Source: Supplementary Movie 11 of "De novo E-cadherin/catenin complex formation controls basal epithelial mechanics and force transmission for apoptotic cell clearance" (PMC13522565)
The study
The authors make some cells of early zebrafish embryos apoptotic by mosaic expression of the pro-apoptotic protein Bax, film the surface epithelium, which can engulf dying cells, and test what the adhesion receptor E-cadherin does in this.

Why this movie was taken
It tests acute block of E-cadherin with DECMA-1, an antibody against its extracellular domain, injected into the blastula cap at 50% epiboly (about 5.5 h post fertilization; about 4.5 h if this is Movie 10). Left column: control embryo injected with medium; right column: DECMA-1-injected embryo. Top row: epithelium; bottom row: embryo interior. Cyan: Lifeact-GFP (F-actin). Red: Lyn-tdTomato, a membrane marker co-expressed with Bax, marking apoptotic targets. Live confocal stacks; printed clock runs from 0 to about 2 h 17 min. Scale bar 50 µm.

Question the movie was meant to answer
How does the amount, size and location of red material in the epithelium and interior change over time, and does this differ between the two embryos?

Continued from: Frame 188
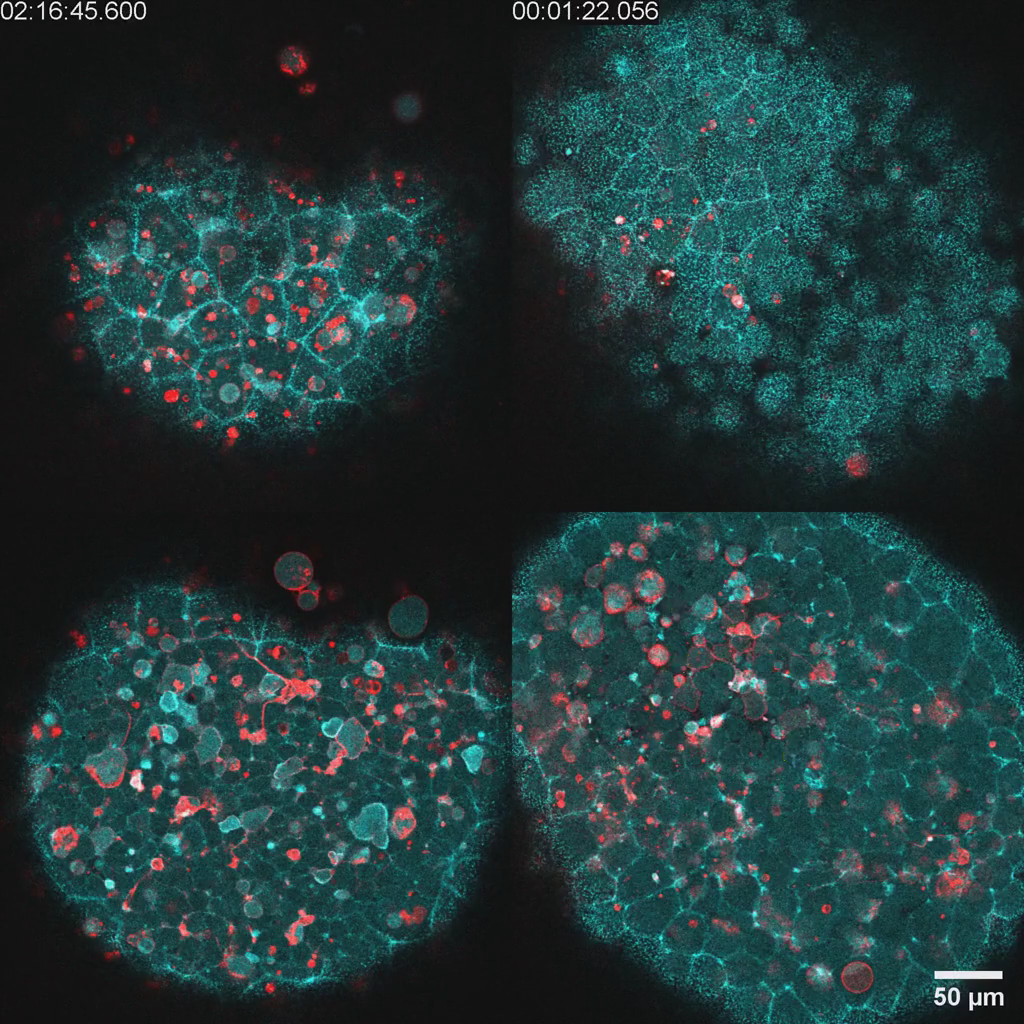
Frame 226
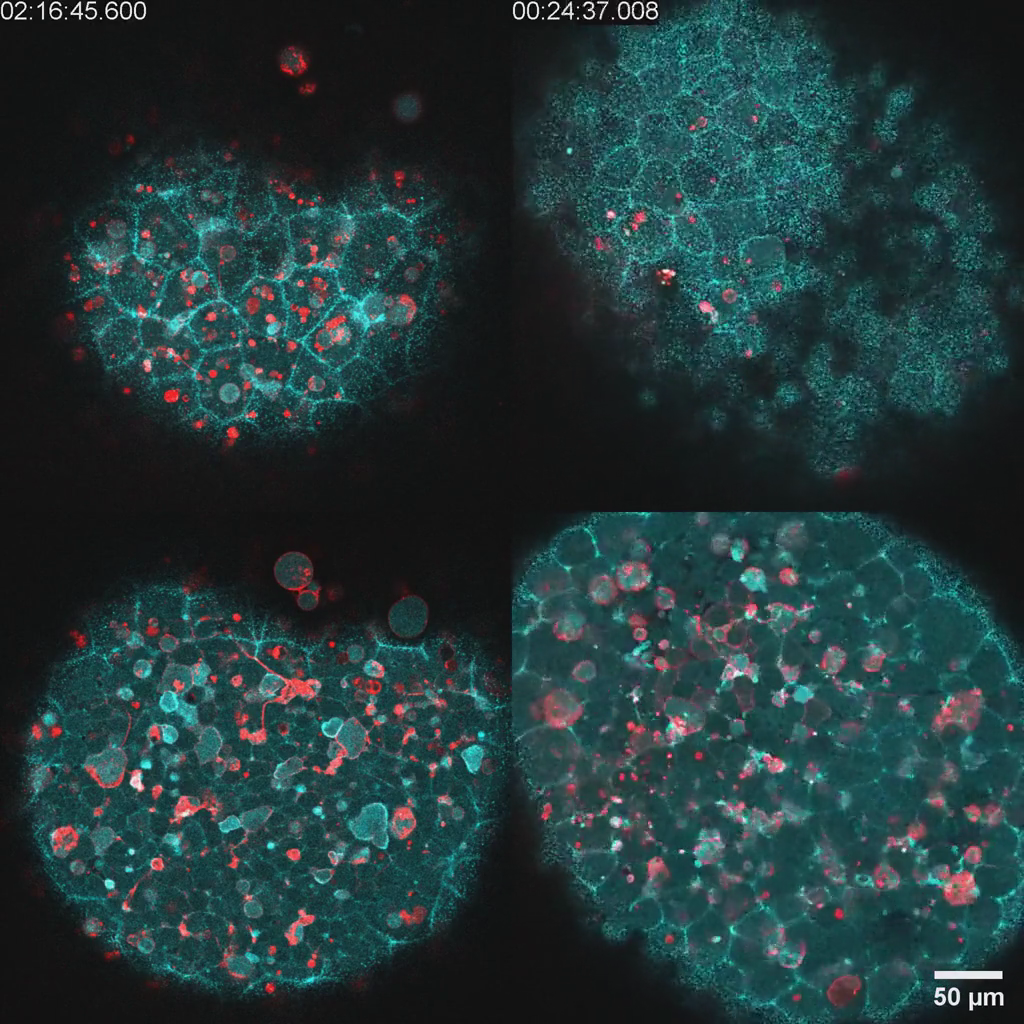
Dying material in the DECMA-1 embryo is being redistributed through the deep layer, with no net clearance and little sign of it entering the epithelium. Over 23 minutes, mainly after the first seven, Lyn-tdTomato spreads from its dense upper-left cluster into the right and lower right of the deep section, yet its total cover stays near 4.5%. Lifeact-rich clumps do grow, while several large round targets persist near the upper margin. Ongoing fragmentation and movement of deep cells probably contribute, though a shifted section could also bring material into view.

Epithelial particles stay sparse and, if anything, thin slightly (about 0.8% to 0.6% cover), keeping roughly the same groupings, which the authors' pointers pick out. The control's epithelium also had not gained by 00:24, so this does not yet separate the two embryos. Impaired capture would fit, but fragments may not be reaching this patch of sheet.

The rounded, speckled surface patches merge or drop out of section. Together with the junctions still lining the margin, this suggests bulging caps of an uneven epithelium rather than the separate cells I described earlier.

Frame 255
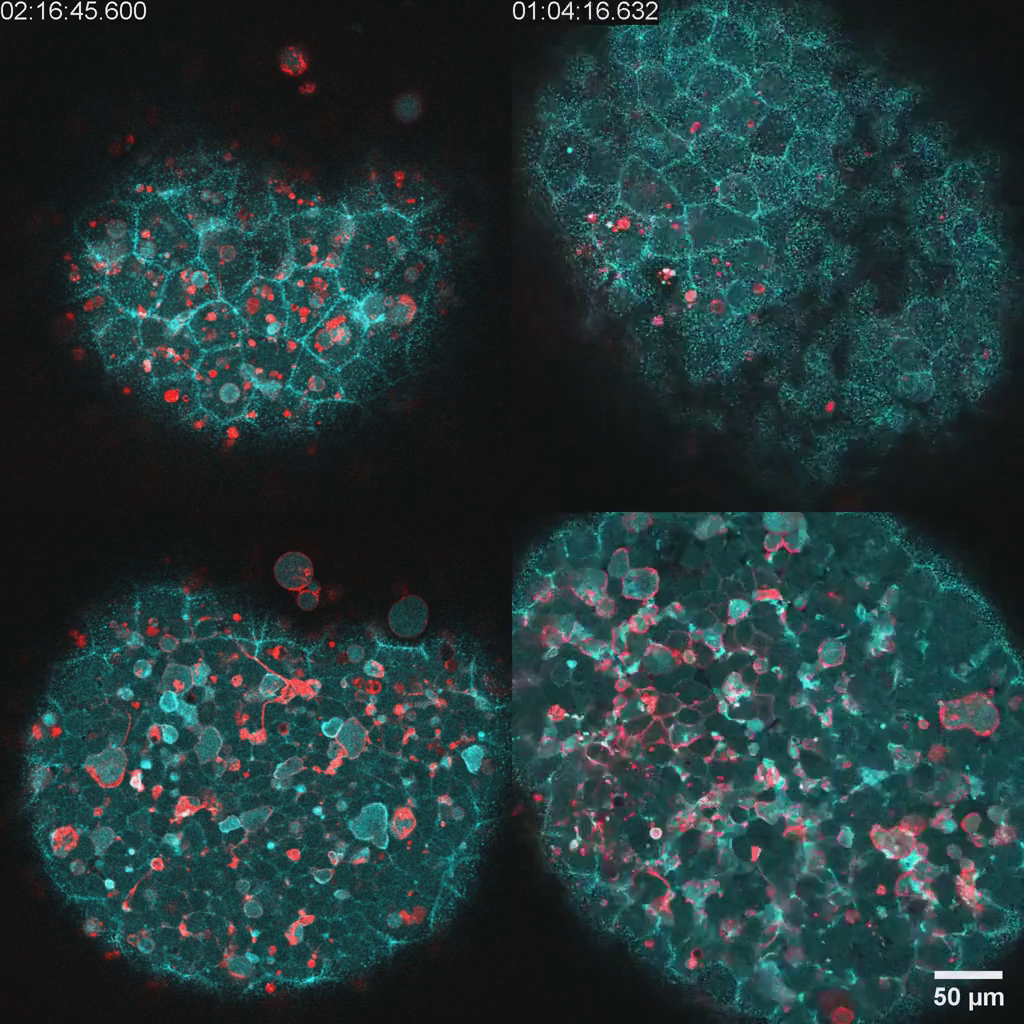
The DECMA-1 embryo's deep layer fills with dying material, with no net clearance over these 40 minutes. Lyn-tdTomato cover of the deep section rises from about 4.6% to 6.5%, mostly by 00:44, and the number of separate bodies grows by about half. Scattered round bodies give way to angular, Lifeact-rich clumps wedged between rounded deep cells, probably as apoptotic cells contract, fragment and are squeezed into spaces between neighbours. Such stretched targets further weaken my idea that E-cadherin block leaves mainly round ones.

Lyn-tdTomato also forms a fine mesh around a patch of touching cells on the left. These are probably cells carrying the marker in their own membranes, since a companion movie of this study shows patches of deep cells with the same smooth outlines; debris coating unlabelled cells is the alternative.

The epithelium remains a continuous polygonal sheet over much of its visible area, supporting the uneven-surface reading. Its particles stay few, at about 0.7% cover, mostly near the left edge, despite the growing load below. This fits failed capture or poor delivery. Fewer epithelial junctions line the deep section's margin, so a deeper plane may exaggerate the interior gain.

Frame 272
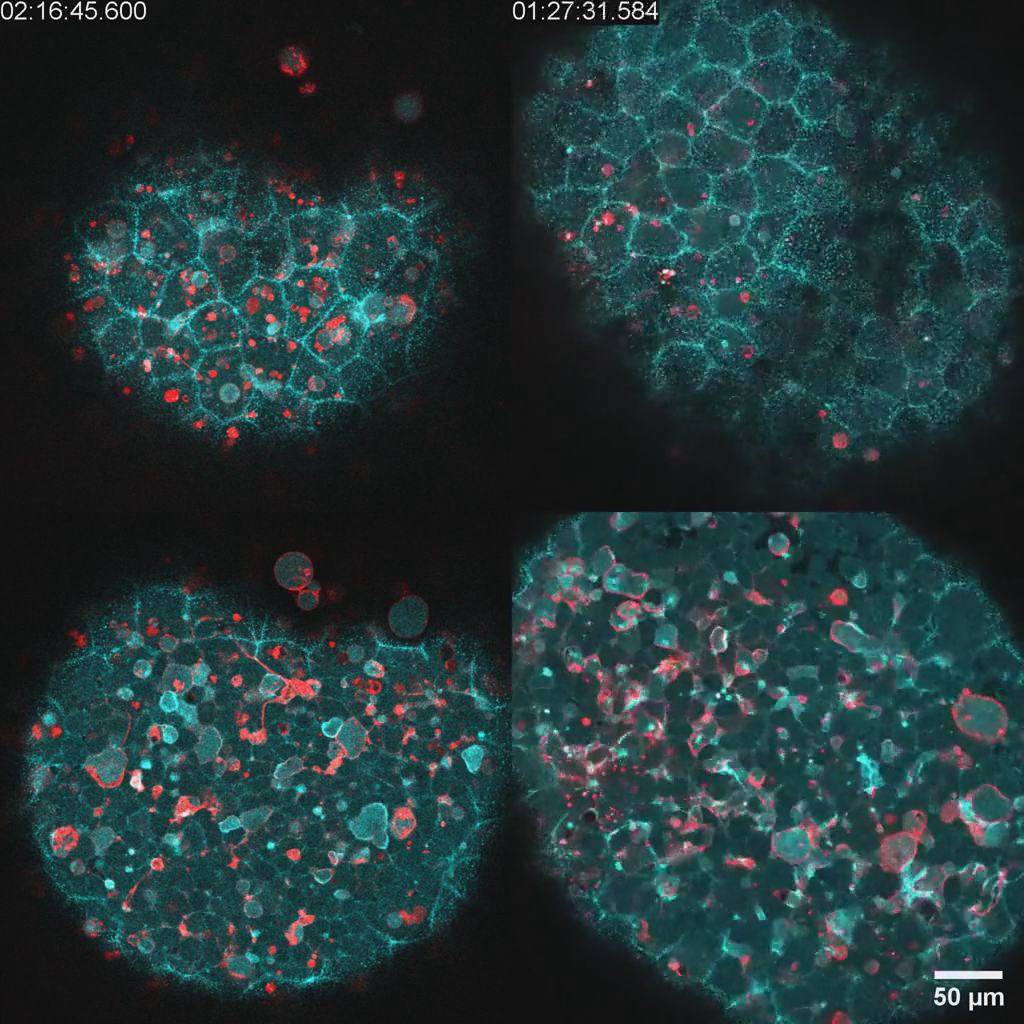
The DECMA-1 embryo's deep layer stops filling and now thins modestly, with Lyn-tdTomato cover of this plane slipping from about 6.5% to 5.6%. Lifeact-rich clumps separate gradually, leaving more closely packed, unlabelled deep cells between them, and the Lyn-tdTomato mesh on the left becomes patchier, with small puncta nearby. Some debris may be eaten by deep cells, but cells moving out of plane would look the same. The big right-hand target rounds from a lobed body into a smooth oval, and a speckled mass below it reshapes among large rounded bodies, which looks like remodelling of dying cells rather than digestion.

The epithelium shows sharper polygonal junctions, now also in part of the area that looked patchy, which supports a largely intact sheet. It gains a few scattered particles (about 0.7% to 0.9% cover), and larger bodies appear at its lower edge after about 01:19, but it remains sparsely loaded, consistent with poor capture or delivery. Epithelial outlines entering the deep section's upper-right margin suggest a shallower plane, which could exaggerate both changes.

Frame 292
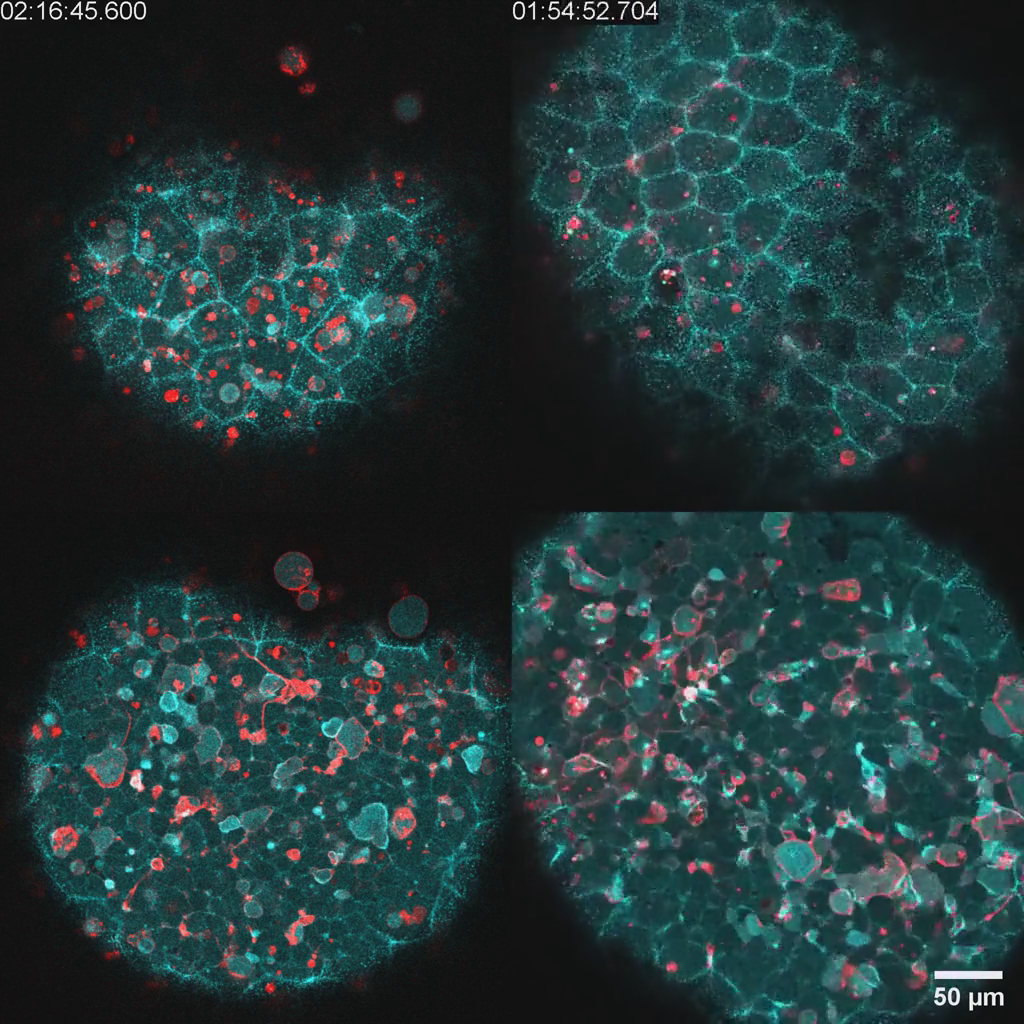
The DECMA-1 embryo's deep layer is mainly remodelling dying material, with only slow loss: Lyn-tdTomato cover slips from about 5.6% to 5.0%. Over 27 minutes, the round Lyn-tdTomato body near the upper margin elongates into a blocky, outlined form, and the large lobed target at lower right spreads into an angular mass pinned against a Lifeact-rich cable between neighbours. A compact body rich in both markers appears in the central-left cluster by about 01:41 and persists, probably a contracted apoptotic remnant, while a branched Lifeact-rich cell or remnant nearby barely changes. Fine labelled outlines remain on the left, as expected if those cells carry the marker themselves.

The epithelium's polygonal junctions become clearer, yet its particles stay sparse, near 1% cover, which still fits poor capture or delivery. One bright, double-labelled clump keeps its exact place and shape while neighbouring epithelial particles slide about 25 µm past it. It is therefore probably debris lying outside the sheet, with the dark patch beside it as its shadow, and should not be counted as engulfed. Because the sheet keeps its junctions, widespread epithelial collapse is an unlikely explanation for the low load.

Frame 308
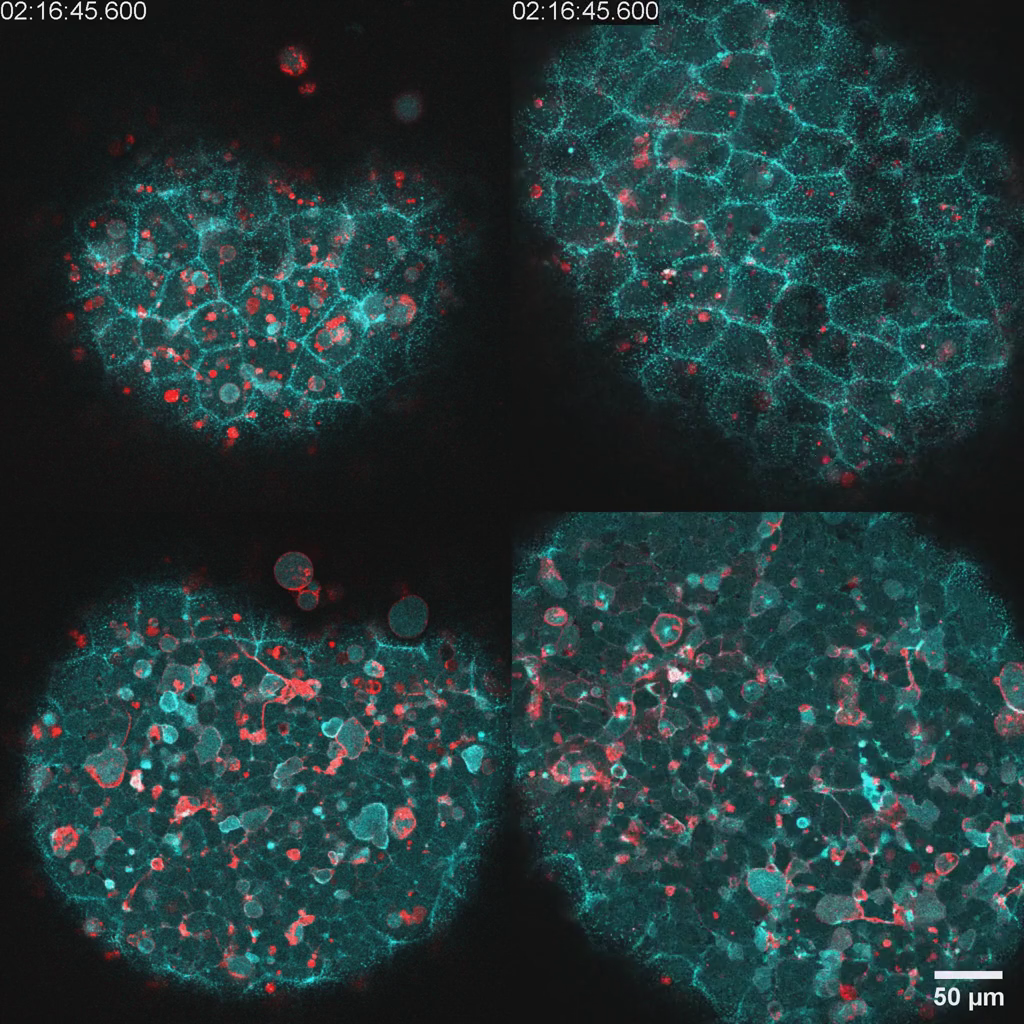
The DECMA-1 embryo ends with much Bax-target debris among its deep cells and little in its epithelium. Interior Lyn-tdTomato cover settles near 4.9%, about where it began. The pale mass at lower right splits into separate lobes by about 02:05, leaving Lyn-tdTomato strands around unlabelled deep cells, probably membrane stretched between its parts. The blocky upper target rounds and shrinks over about ten minutes, then leaves the section at the end, through fragmentation, uptake or movement out of plane. The compact double-labelled body and branched Lifeact-rich cell persist, so clearance is patchy at best.

The epithelium keeps its junctions and gains small particles and a few hazy patches near junctions, rising from about 1.0% to 1.3% cover. The fixed bright clump stays in place as cell outlines pass beneath it, which again puts it outside the sheet.

At matched endpoints, Lyn-tdTomato covers about 6% of the control's epithelial section and 1.3% of this one, and the control's bodies are larger, while both interiors retain targets. This fits E-cadherin-dependent capture, but an epithelial difference existed at time zero, and unequal Bax load, section depth and debris delivery remain alternatives with one embryo each.

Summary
The enveloping layer, a sealed epithelial sheet, lies over loosely packed deep cells; other work shows that it engulfs dying neighbours. In the control, Bax targets begin as a heavy, branched Lyn-tdTomato network. Between about 00:19 and 01:41 this thins into separate clumps and its cover of the deep section falls from about 10% to 6%, then holds; several large targets and a long process remain at 02:16. Over much the same period, mainly 00:25 to 01:20, Lyn-tdTomato cover of the epithelial section triples from about 2% to nearly 6%. Its bodies grow larger, and one about 11 µm across appears within a single epithelial cell at about 01:03 and stays. These are probably phagosomes holding digesting fragments.

In the DECMA-1 embryo, interior targets begin mostly as round bodies covering about 4.5% of the section. They spread by 00:24 without net change, fill the layer to about 6.5% by 01:04 as angular clumps, then thin back to about 4.9%. The epithelium stays near 0.7% cover for the first hour and ends at only about 1.3%, while its polygonal junctions become clearer, so general collapse of the sheet is unlikely. Probably, fragments form but are poorly captured or delivered. No capture was followed from start to finish in either embryo.

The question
The movie answers this partly. In the control, interior material decreases while epithelial material rises and its bodies enlarge, with opposite trends over the same hour (left side, 00:19, 00:41, 01:11 and 02:16). In the DECMA-1 embryo, interior material rises and falls back with no net loss, while epithelial particles stay small and sparse (right side, 00:00, 01:04 and 02:16). The epithelial difference grows from roughly threefold at the start to more than fourfold at the end. This fits E-cadherin-dependent uptake. However, part of that difference was present at time zero, the control began with about twice the interior cover, section depth changes, and debris delivery may differ. One embryo per condition, seen in single planes without proof of internalisation, cannot establish cause.

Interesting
1. The control's dying cells keep a branched trunk and thin process for over two hours. These could be tethers that delay fragmentation or processes of a still-living cell. Persistence is fairly certain, identity is not. Caspase and Annexin V reporters plus laser cutting would test this.

2. A smooth sphere loses its Lifeact ring, then vanishes from both sections within one 82-second interval at about 01:31, and the dark gap around it fills at once. It may have lysed or been expelled, with a fluid-filled pit collapsing as it went. The disappearance is clear, the mechanism is speculative. Fast volumetric imaging with a membrane-integrity dye and a myosin reporter would distinguish these.

3. In the DECMA-1 embryo, Lyn-tdTomato outlines touching deep cells on the left, as a mesh by 01:04. These are probably cells expressing the marker themselves, as in similar patches in a companion movie, which raises the question of why some marked cells stay joined while others die. Debris coating living neighbours is the alternative. I am fairly sure of the outlines and less sure of their origin. A caspase reporter combined with a second membrane marker restricted to unlabelled cells would test this.

